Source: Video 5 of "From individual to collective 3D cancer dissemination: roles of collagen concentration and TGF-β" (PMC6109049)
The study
The authors embed H1299 cells (a human metastatic non-small cell lung cancer line) as single cells in collagen I gels inside microfluidic devices, vary the collagen concentration and the presence of TGF-β, and measure the shape and movement of single cells and of the multicellular clusters that grow from them.

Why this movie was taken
It is part of the comparison of cluster behaviour by shape class. Clusters are sorted by eccentricity (below or above 0.8); this movie is an example of the above-0.8 class. According to the text, these clusters were in 4 mg/mL collagen with 10 ng/mL TGF-β, renewed daily, and were filmed after 7 days of treatment. Single panel, transmitted light (bright-field or phase contrast), greyscale, no fluorescent marker. Filming lasted 24 h; the interval is probably 20 min, which fits 73 frames. No clock or scale bar is visible in the frames checked.

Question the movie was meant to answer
How do the shape, outline and position of a cluster of this class change, if at all, over a day in the gel?

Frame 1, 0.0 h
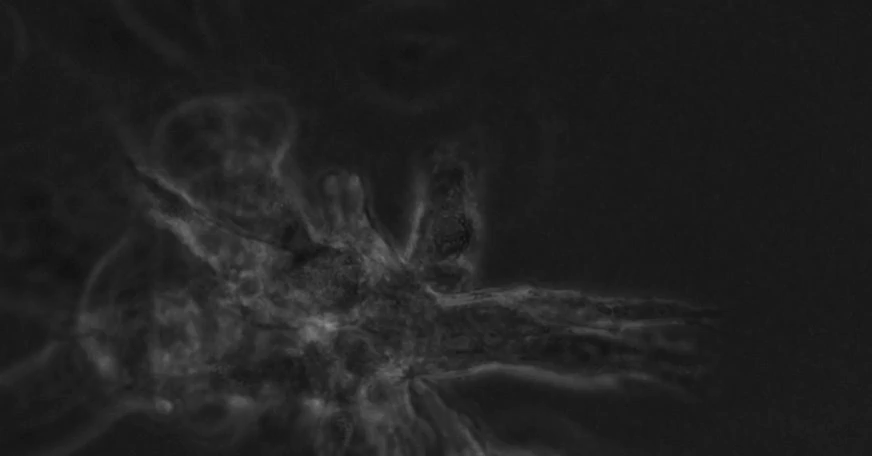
H1299 cells, seeded singly in collagen I, have grown into a multicellular cluster whose shape depends on a balance: cell-cell adhesion and cortical tension hold it compact, while protrusion, traction on collagen fibres and proteolysis let cells push outward. At 4 mg/mL the collagen mesh is dense, and in other work cells in such gels must squeeze their nuclei through small pores or widen them with matrix metalloproteinases. TGF-β is known to favour this by promoting mesenchymal traits, contractility and protease expression. The movie tests whether a cluster of this elongated class keeps remodelling its outline, or shifts position, over a day.

After a week of TGF-β, the cluster is already invasive rather than a smooth spheroid. Its cells crowd into a core, where overlapping bodies scatter light and individual borders are hard to trace, and from there they extend projections in several directions. The longest is a pair of nearly parallel strands tapering into otherwise empty gel; they are broad enough at the base to contain cell bodies, so they are probably collective strands or very elongated cells. Shorter, blunter lobes, one with granular cytoplasm, stand beside them. Blurred outlines lie at other depths; some may be parts of the cluster and others separate neighbouring cells. One frame cannot show which projections are advancing.

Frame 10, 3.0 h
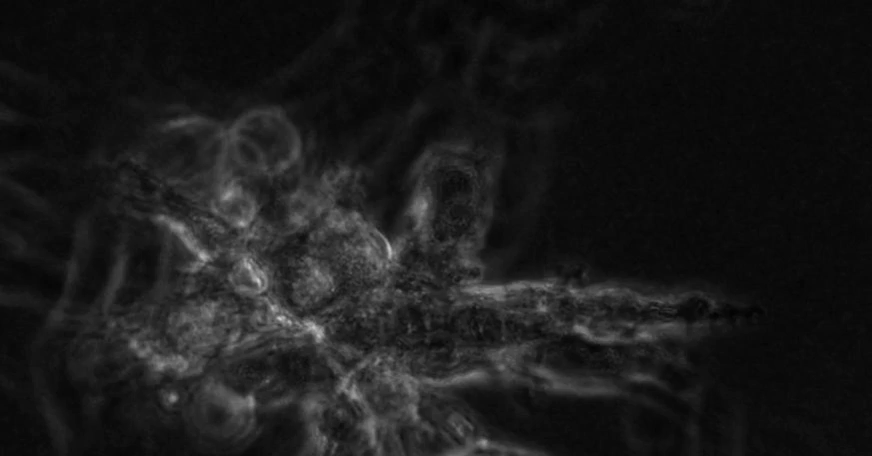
The cluster remodels its edge locally while staying in place: one invasive strand creeps forward and the cells behind it rearrange. The upper member of the long pair gains a short, thin, beaded tip, most clearly after 1 h, while its lower partner, which already ends in several fine prongs, makes no clear advance. A small side bump appears on the upper strand by 2 h and persists, perhaps a bleb or a side protrusion. Slow lengthening would fit a leading cell pulling on collagen and working its way through dense mesh, though neither traction nor proteolysis is visible.

The core changes faster. A rounded, granular cell mass at the rear stands out near 1.3 h, then loses its distinct outline. The short finger between the two upper lobes narrows and is no longer distinct by 3 h, perhaps because a cell retracted it. The broad granular body at its base, partly outlined since about 0.7 h, then shows a smooth, curved edge, so it is probably a large core cell or group that was there already. Movement through focus could contribute to both changes. The neighbouring granular lobe changes shape but stays attached.

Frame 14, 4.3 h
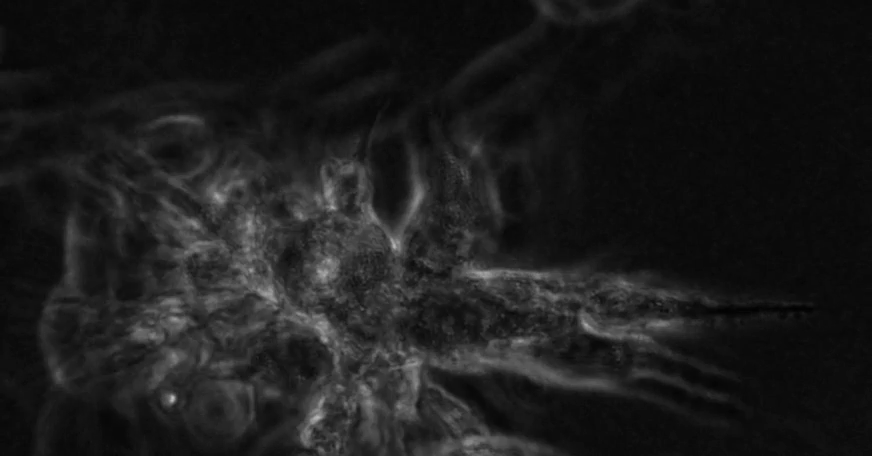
The cluster's invasive strands now probe the gel with thin protrusions, while the bulk of their cell material stays behind. The tip of the upper long strand barely moves until 3.3 h, then lengthens into a straight, slender spike by 4.3 h; the thick part of the strand does not follow it. On the lower partner, the fine prongs already present grow longer from about 3.7 h, and about three slanting, parallel ones are clear by 4.3 h. Such spikes fit between collagen fibres more easily than a nucleus, so extension can outpace movement of the cell body. They may be actin-rich, but in other carcinoma cells treated with TGF-β in collagen, long protrusions of this kind were microtubule-based: colchicine abolished them, while an actin inhibitor blocked their formation only partly (PMC3534040).

At the top, the granular body loses its smooth edge and by 4.0 h puts out a short knob, later with a hair-thin process beside it. The neighbouring lobe loses its rounded cap and becomes more tapered, though defocus may add to this. The upper strand's side bump is gone by 4.0 h, so it was transient. The core rearranges but stays in place.

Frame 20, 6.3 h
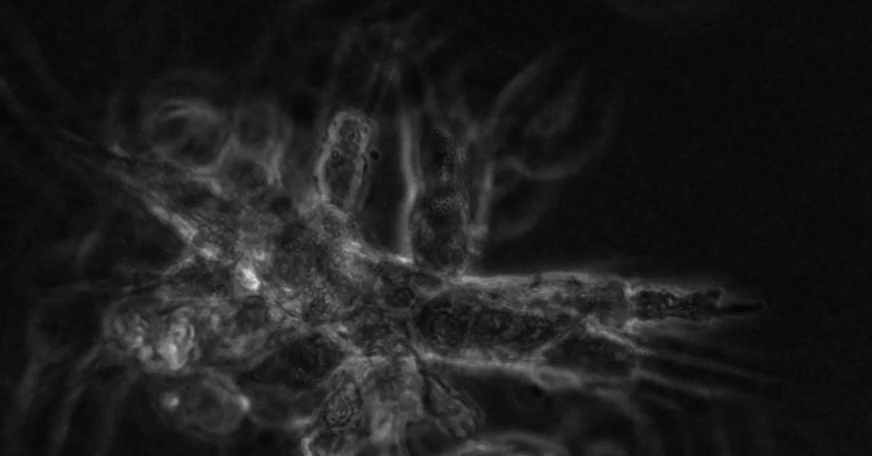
The leading protrusions now follow two different courses. The upper strand's spike keeps lengthening until 5.3 h, then shortens abruptly by 5.7 h, losing in one interval more than it had gained in the previous hour. The strand itself does not withdraw: by 6.3 h its granular, thicker front reaches slightly farther into the gel than at 4.3 h, with only a stubby point ahead of it. The spike was probably a searching protrusion that lost its hold on collagen or was drawn in as cytoplasm moved forward. The lower strand's fine prongs persist.

The short knob at the top, by contrast, advances as a broad body. It grows into a blunt, granular finger, fastest between 5.3 and 5.7 h, and narrows at its base by 6.3 h, as if a cell were moving out while still attached. Pressure-driven extension or an already opened track could explain this.

In the core, the rounded mass loses its outline by 6.3 h, through rearrangement or a focus shift. The cluster's centre stays put.

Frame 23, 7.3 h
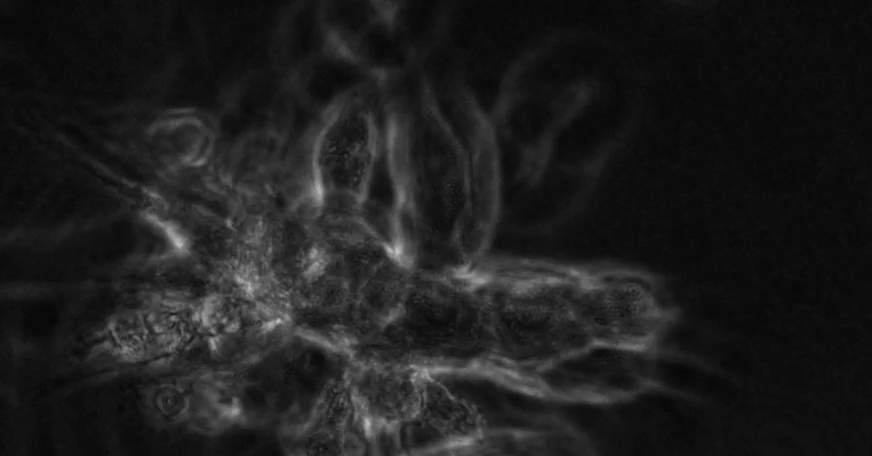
The long upper strand now gives back ground. Its spike is intact at 6.7 h but gone by 7.0 h, and the slim granular front behind it then shortens and thickens, leaving a broad, blunt end by 7.3 h. The gain noted at 6.3 h was therefore not secure. A plausible cause is that adhesions to collagen at the tip failed and actomyosin tension pulled cytoplasm back. The lower partner does not retreat: its end broadens beside the shortened strand, and faint prongs persist ahead.

At the top, the granular finger changes from round-capped to a tapered spindle and reaches slightly farther out, as expected of a cell elongating along a track. Its neighbour also looks longer and smoother, but both blur, so defocus may contribute.

In the core, a rounded body with a curved edge appears beneath the finger at 6.7 h and remains partly outlined at 7.3 h. A cell may have rounded up or shifted in depth; no division is visible. The cluster's core stays in place.

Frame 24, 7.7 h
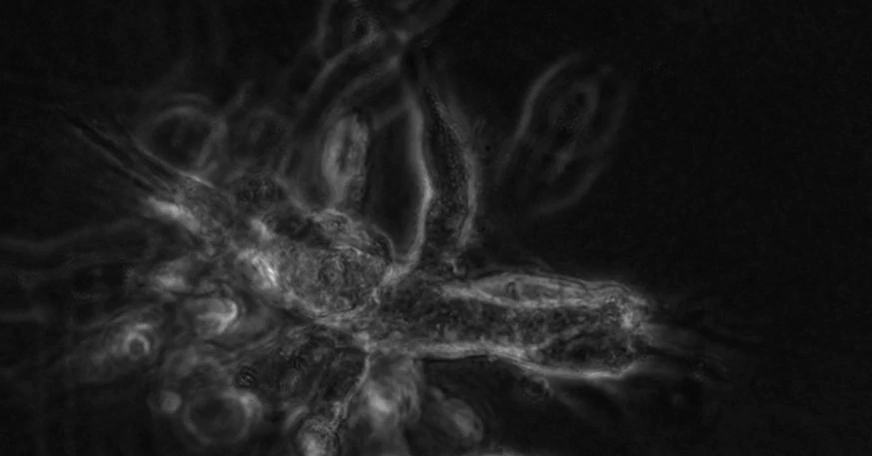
The cluster probably did not reorganise as a whole in these 20 minutes. Nearly every part of it changes sharpness at once, including separate cells, which points to a different focal depth rather than coordinated movement, so small shifts in overall position cannot be read as migration here. The long strand's thick front is nevertheless still blunt and short in this new plane, well behind its reach at 6.7 h, which supports a real withdrawal of its cell material.

The new plane shows how the cells are stacked. A large, finely granular body fills the core, bounded by a smooth edge and containing a round structure that could be a nucleus; it is probably a cell lying at another depth, not one that has just formed. In the long pair, the lower strand is now broad and granular while the upper is a pale, narrow band, so the two overlap in depth. Thin, slanting processes still extend beyond their blunt ends. They resemble the prongs seen on the lower member before, rather than the lost straight spike.

At the top, the neighbouring lobe resolves as a slender, curved, granular process, so its smooth, broad outline at 7.3 h was largely defocus.

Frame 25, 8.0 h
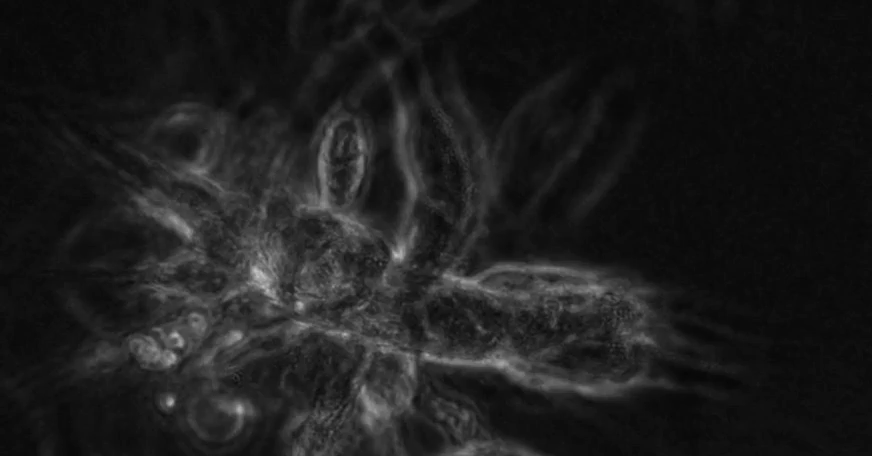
The cluster again shows no clear net movement: the focal plane has shifted once more, sharpening some cells while the curved process at the top blurs, so most differences reflect depth. The thick front of the long strand ends about where it did at 7.7 h, although the plane differs, so its bulk really does lie farther back than at 6.7 h.

What this plane adds is the strand's leading edge. Several fine, roughly parallel processes extend into the gel from its broad, granular end. They are probably cytoskeletal protrusions gripping or probing collagen, so the strand still explores although its bulk has withdrawn and stalled.

Above the core, the granular finger that grew out between 5.3 and 6.3 h now shows as a short oval lobe with a continuous border and granular interior, probably a single cell body still touching the core. At the lower rear, a group of small round bodies comes into view. They could be blebs or fragments of a dying cell, but one ring was already visible there, and defocus may have hidden the rest.

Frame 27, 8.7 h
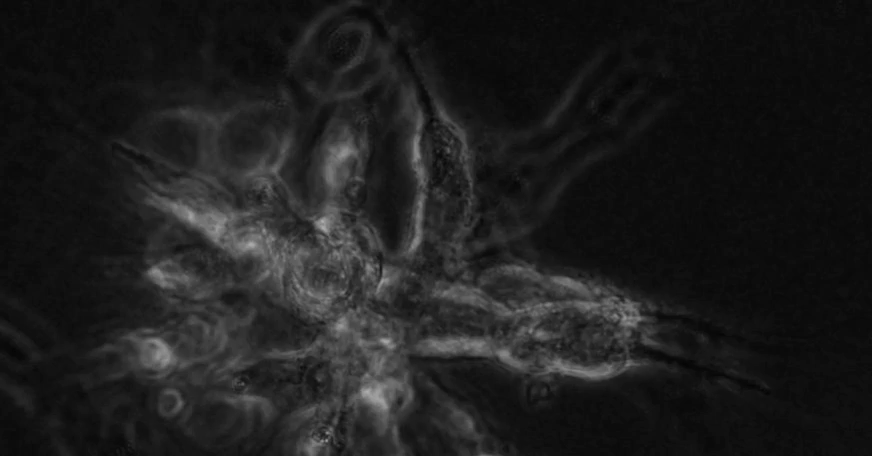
The cluster keeps several invasive processes extended at once without moving its core. The long strand's thick front ends about where it did at 8.0 h, and the fine processes seen there resolve at 8.7 h as two long, slender extensions. A focus shift just before 8.7 h reveals them rather than shows them growing, since both were faintly present earlier. Sustained extension ahead of a stalled body fits the idea that the nucleus and bulk cytoplasm, not protrusion, limit advance through the dense collagen. Lost grip on collagen, with contraction of the strand's front, could also hold the body back.

The curved process at the top now shows a granular, spindle-shaped swelling with a long, thin extension, probably an elongated mesenchymal-type cell. A rear strand also tapers to a fine tip, so protrusions point in different directions.

The core's rounded body is more sharply outlined by 8.3 h, then ringed at 8.7 h. Rounding is possible, but depth could explain it, and no division is visible.

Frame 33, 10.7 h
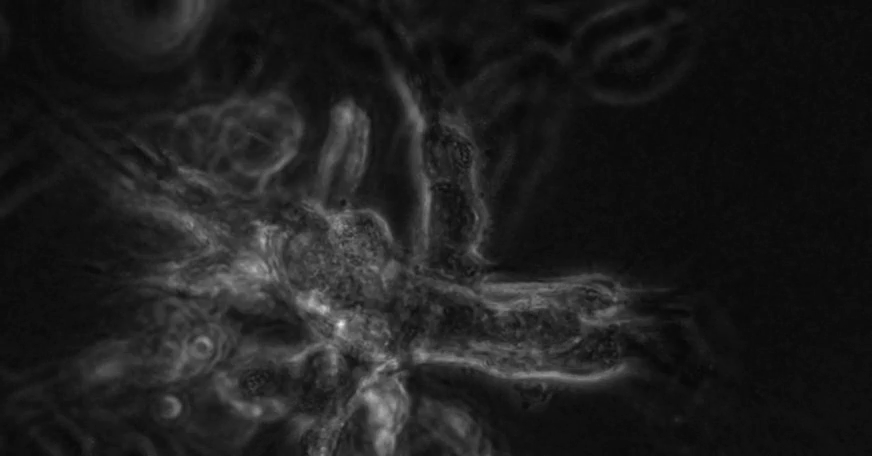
The cluster keeps its place while its long strand remains withdrawn. In the core, the ringed body becomes a clear sphere at 9.0 and 9.3 h, then looks like an irregular granular mass at 9.7 to 10.3 h, and regains a near-circular edge by 10.7 h. Over the same frames the upper spindle and its thin extension sharpen and then soften, so a depth change probably explains the lost outline better than rounding and respreading. Two adjoining granular domains are visible at 10.7 h. They could be two cells, but no furrow or chromosomes are seen.

The long strand fills out behind its stalled front, its narrow neck becoming broad and granular by 9.7 h. Cells probably moved or thickened along the existing track, since the tip gains no ground. Its fine processes look shorter by 10.7 h, though defocus may hide their ends.

The upper spindle likewise thickens toward its base, ending with two granular compartments that may be cells in file. The short oval lobe beside it looks slimmer and rod-like from 9.7 h, perhaps through elongation, rotation or blur.

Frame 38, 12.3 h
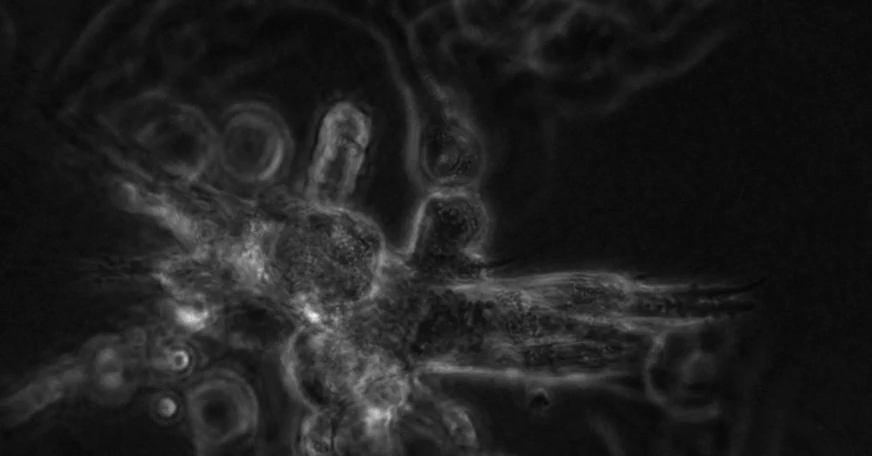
The long strand advances again, and cells in the upper spindle round up, while the core stays in place. The strand's fine processes lengthen from 11.0 h and by 12.3 h reach well beyond their 10.7 h position. Granular cell material follows them along the upper member, regaining about half the width of the large core body, so here the bulk is no longer stalled. Beside the lower end, a blurred round body appears at 11.7 h, probably a separate cell at another depth.

In the upper spindle, the two granular compartments begin to bulge by 11.7 h, pinch apart by 12.0 h, and at 12.3 h are two rounded bodies with a clear border. This strengthens the idea of two cells in file; loss of adhesion or rising cortical tension could round both. They might be daughters of a recent division. The lack of a mitotic sphere beforehand does not exclude this, because other mesenchymal cells in collagen can stay elongated through mitosis (PMC4872764).

The core body has a rounded outline from 11.3 h. A line divides it into two parts until 12.0 h and is lost at 12.3 h, so overlapping cells are likely.

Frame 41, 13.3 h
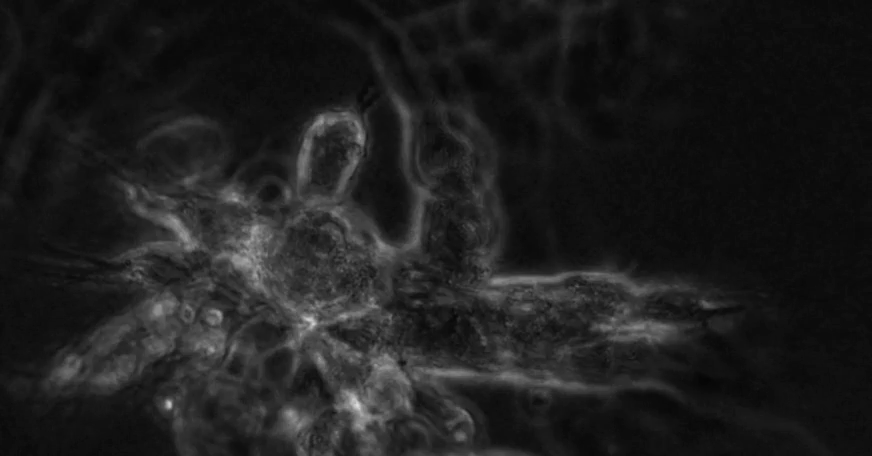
The long strand keeps the ground it has regained, and the sharp rounding in the upper spindle softens. The bright border between the spindle's two round bodies fades by 12.7 h, and by 13.0 h the lower body looks elongated while the upper stays compact. At 13.3 h defocus broadens the whole column, but two bulges remain, so full respreading is not shown. Cells in file and daughter cells would both fit.

The strand's fine processes hold most of their reach, and granular material stays well forward along them from 12.7 to 13.3 h. Cytoplasm, and perhaps a cell body, is therefore following the protrusions. The rod on the core thickens into a club with short spikes at its cap.

The rear lobe, drawn out into a long process at 12.3 h, ends in a rounded tip by 13.0 h, perhaps a bleb or a cell pulling in. The core body is rounded, with its clearest edge at 13.0 h. The blurred round body by the long strand disappears, and other rings fade or shift, so depth remains likely for those. The core stays put.

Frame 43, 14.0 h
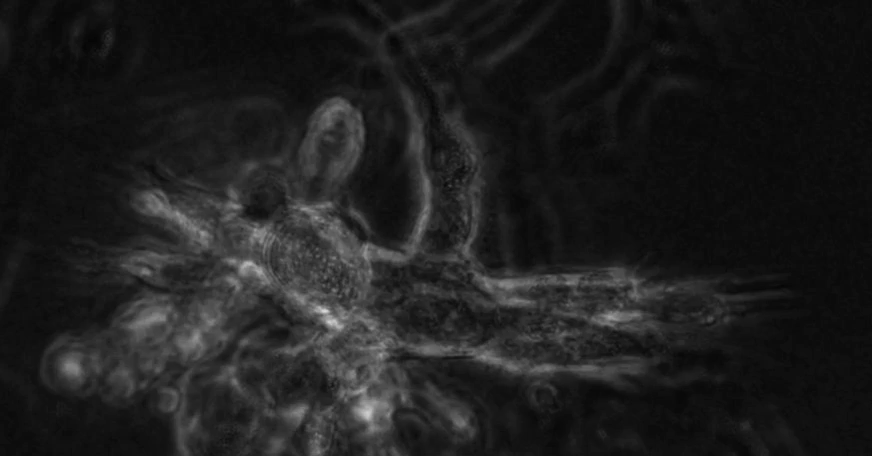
The cluster keeps its anchored, branching form. Much of the apparent change comes from a focus shift between 13.7 and 14.0 h, which alters separate structures across the gel too. The new plane resolves the long strand into overlapping, elongated granular bodies rather than one thick mass. An oval outline near its base could be a cell or nucleus, which supports a collective strand. At the tip, another rounded granular body now sits directly behind the fine processes, farther out than the blunt front of 10.7 h, so a leading cell has probably moved up the probed track. The fine parallel processes reach slightly farther by 13.7 h and are clear at 14.0 h, but added length cannot be separated from better focus.

The upper spindle still looks two-lobed at 13.7 h, then slender and granular at 14.0 h, which may be respreading or only the new depth.

The club on the core shows a small round bump at its cap at 13.7 h, perhaps a bleb, before blurring. The large core body remains rounded, with a smooth oval edge at 14.0 h.

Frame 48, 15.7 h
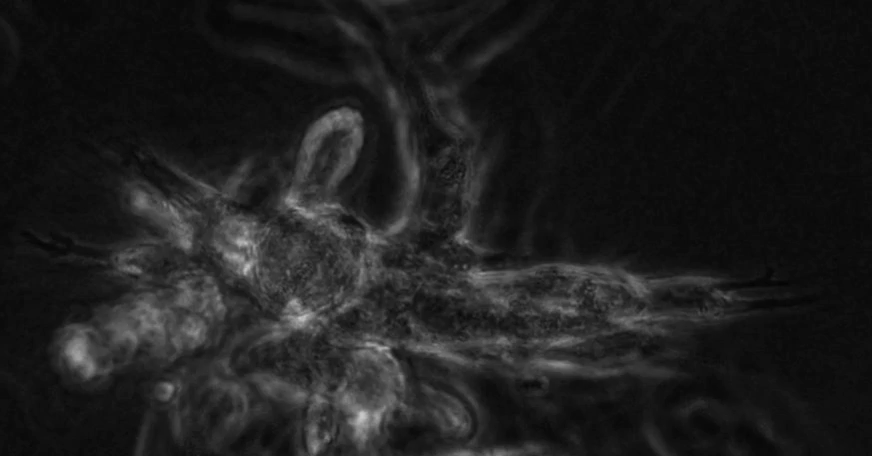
The large core body keeps its rounded form, while the rest of the cluster holds its position. Its oval outline broadens by 14.7 h and is nearly circular at 15.0 and 15.7 h, but a body of similar size and place already had a rounded edge at 13.0 h. The body is therefore probably round over hours, with its clearest edge depending on focus, rather than newly rounding here. High cortical tension with little spreading, a very large cell or several compacted cells could explain this; no chromosomes or furrow are visible. A second body beneath it looks round-edged at 14.7 and 15.3 h but indistinct at 15.7 h, probably through depth.

The rear strands now show long, branched processes reaching into the gel, clearest at 15.7 h. Some were faint before, so focus explains part of their apparent growth. The long strand's front holds the position it reached by 14.0 h, with its fine processes extended ahead, and its shaft looks fuller and more granular. The club on the core bends at its cap, so it remodels without clearly advancing.

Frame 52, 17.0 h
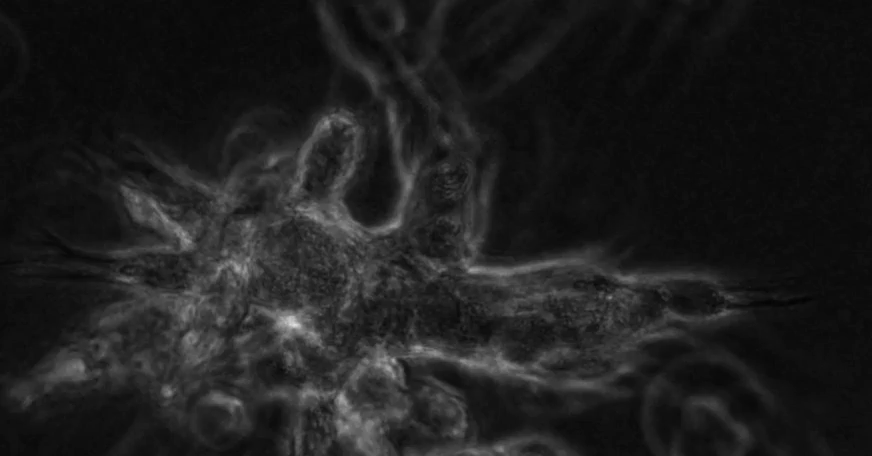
The large core body stays rounded until at least 16.7 h. Its long persistence makes a brief rounding flicker, or a single ordinary mitosis, an unlikely explanation. It keeps a granular interior, with no furrow or separating daughters; sustained cortical tension, mitotic arrest or several tightly packed cells could all fit. Its rim fades at 17.0 h, but a focus shift then changes neighbouring structures too, so respreading is not established.

The rear lobe ends in a rounded mass at first, resolves into two round bodies at 16.3 h, and at 17.0 h appears as a granular spindle reaching farther into the gel. A cell may have elongated outward, though depth could explain much of this. A dark, forked rear process stays visible beside it.

The long strand's fine processes gain no clear reach. The oval body just behind them, perhaps a cell or nucleus, stays in place at the front, supporting cells in file. The club's cap shows small bumps, probably blebs, without lengthening. The core remains anchored.

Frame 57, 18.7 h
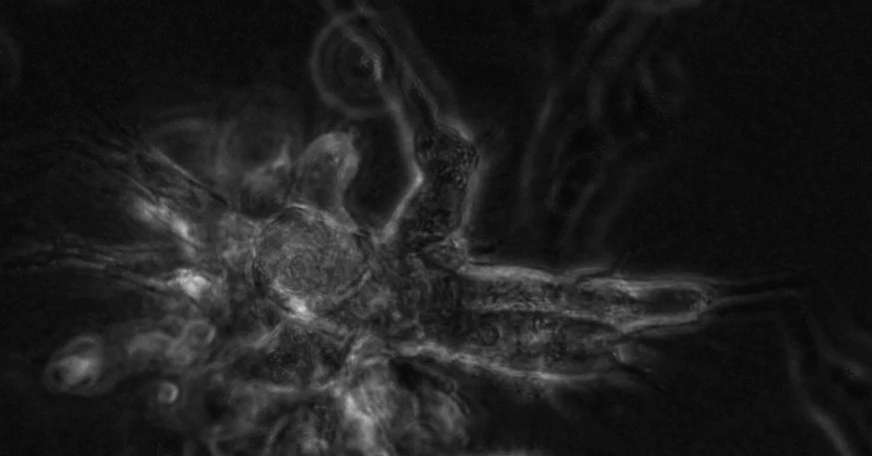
The rear lobe returns from its brief spindle shape to a rounded tip, while the core stays anchored. The spindle thickens by 17.3 h, and by 17.7 h it has resolved into a ball at the tip and a broad, smooth-edged granular body nearer the core. The ball lies about where the rounded mass lay before 17.0 h and persists through later focus changes. The outward reach was therefore short-lived or a view of another depth, not a secured advance. A rounded cell, large bleb or dying cell could form the ball.

The large core body regains a sharp, nearly circular rim by 18.7 h, so its fading at 17.0 h was probably defocus. Roundness lasting this long without a furrow makes ordinary mitosis unlikely; mitotic arrest, a large rounded cell or several compacted cells remain possible.

The long strand again resolves into two parallel members, but its fine processes gain no reach. Beyond its tip, a blurred separate cell elongates and moves past, covering much of the core body's width in under two hours, so single cells nearby can travel while the cluster holds still. The club changes shape without advancing.

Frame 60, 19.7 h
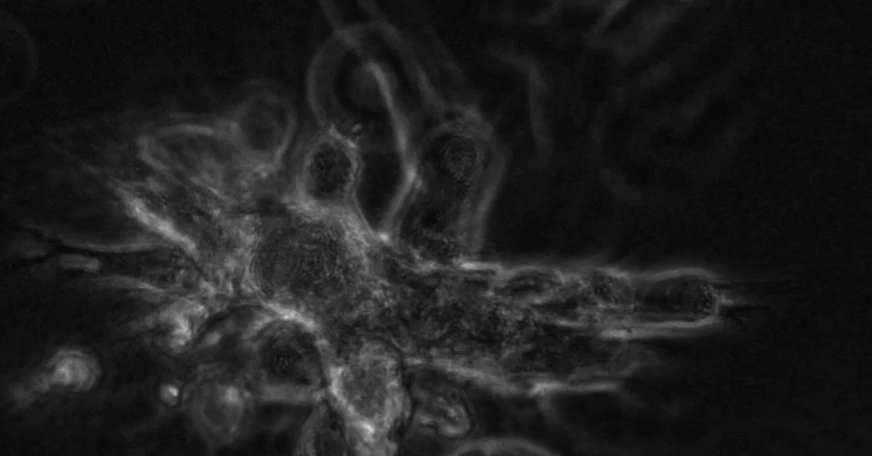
The cluster's cells round up or become separately outlined while the core and main front hold position. The club on the core gains a rounded, granular head above a narrower base by 19.7 h, with small spikes or blebs persisting at its cap. A second body beneath the large core body shows a smooth, curved edge from 19.3 h. Local cortical tension could round both, but a focus shift affects much of the cluster, so widespread rounding is not established. The large core body loses its crisp rim after 18.7 h yet keeps a roundish granular interior; neither division nor respreading is visible.

The long strand's upper member shows a notch at 19.0 h, then a scalloped edge, supporting elongated cells in file. Its blunt front gains almost nothing. Its two fine processes keep their reach through 19.3 h. At 19.7 h the upper one is only faint, probably through defocus, while the lower is a short, forked stub at a sharply focused front, so it has probably shortened. A rear process is clearly forked, so cells still probe the gel there. The rear ball shifts inward and back, without lasting retraction.

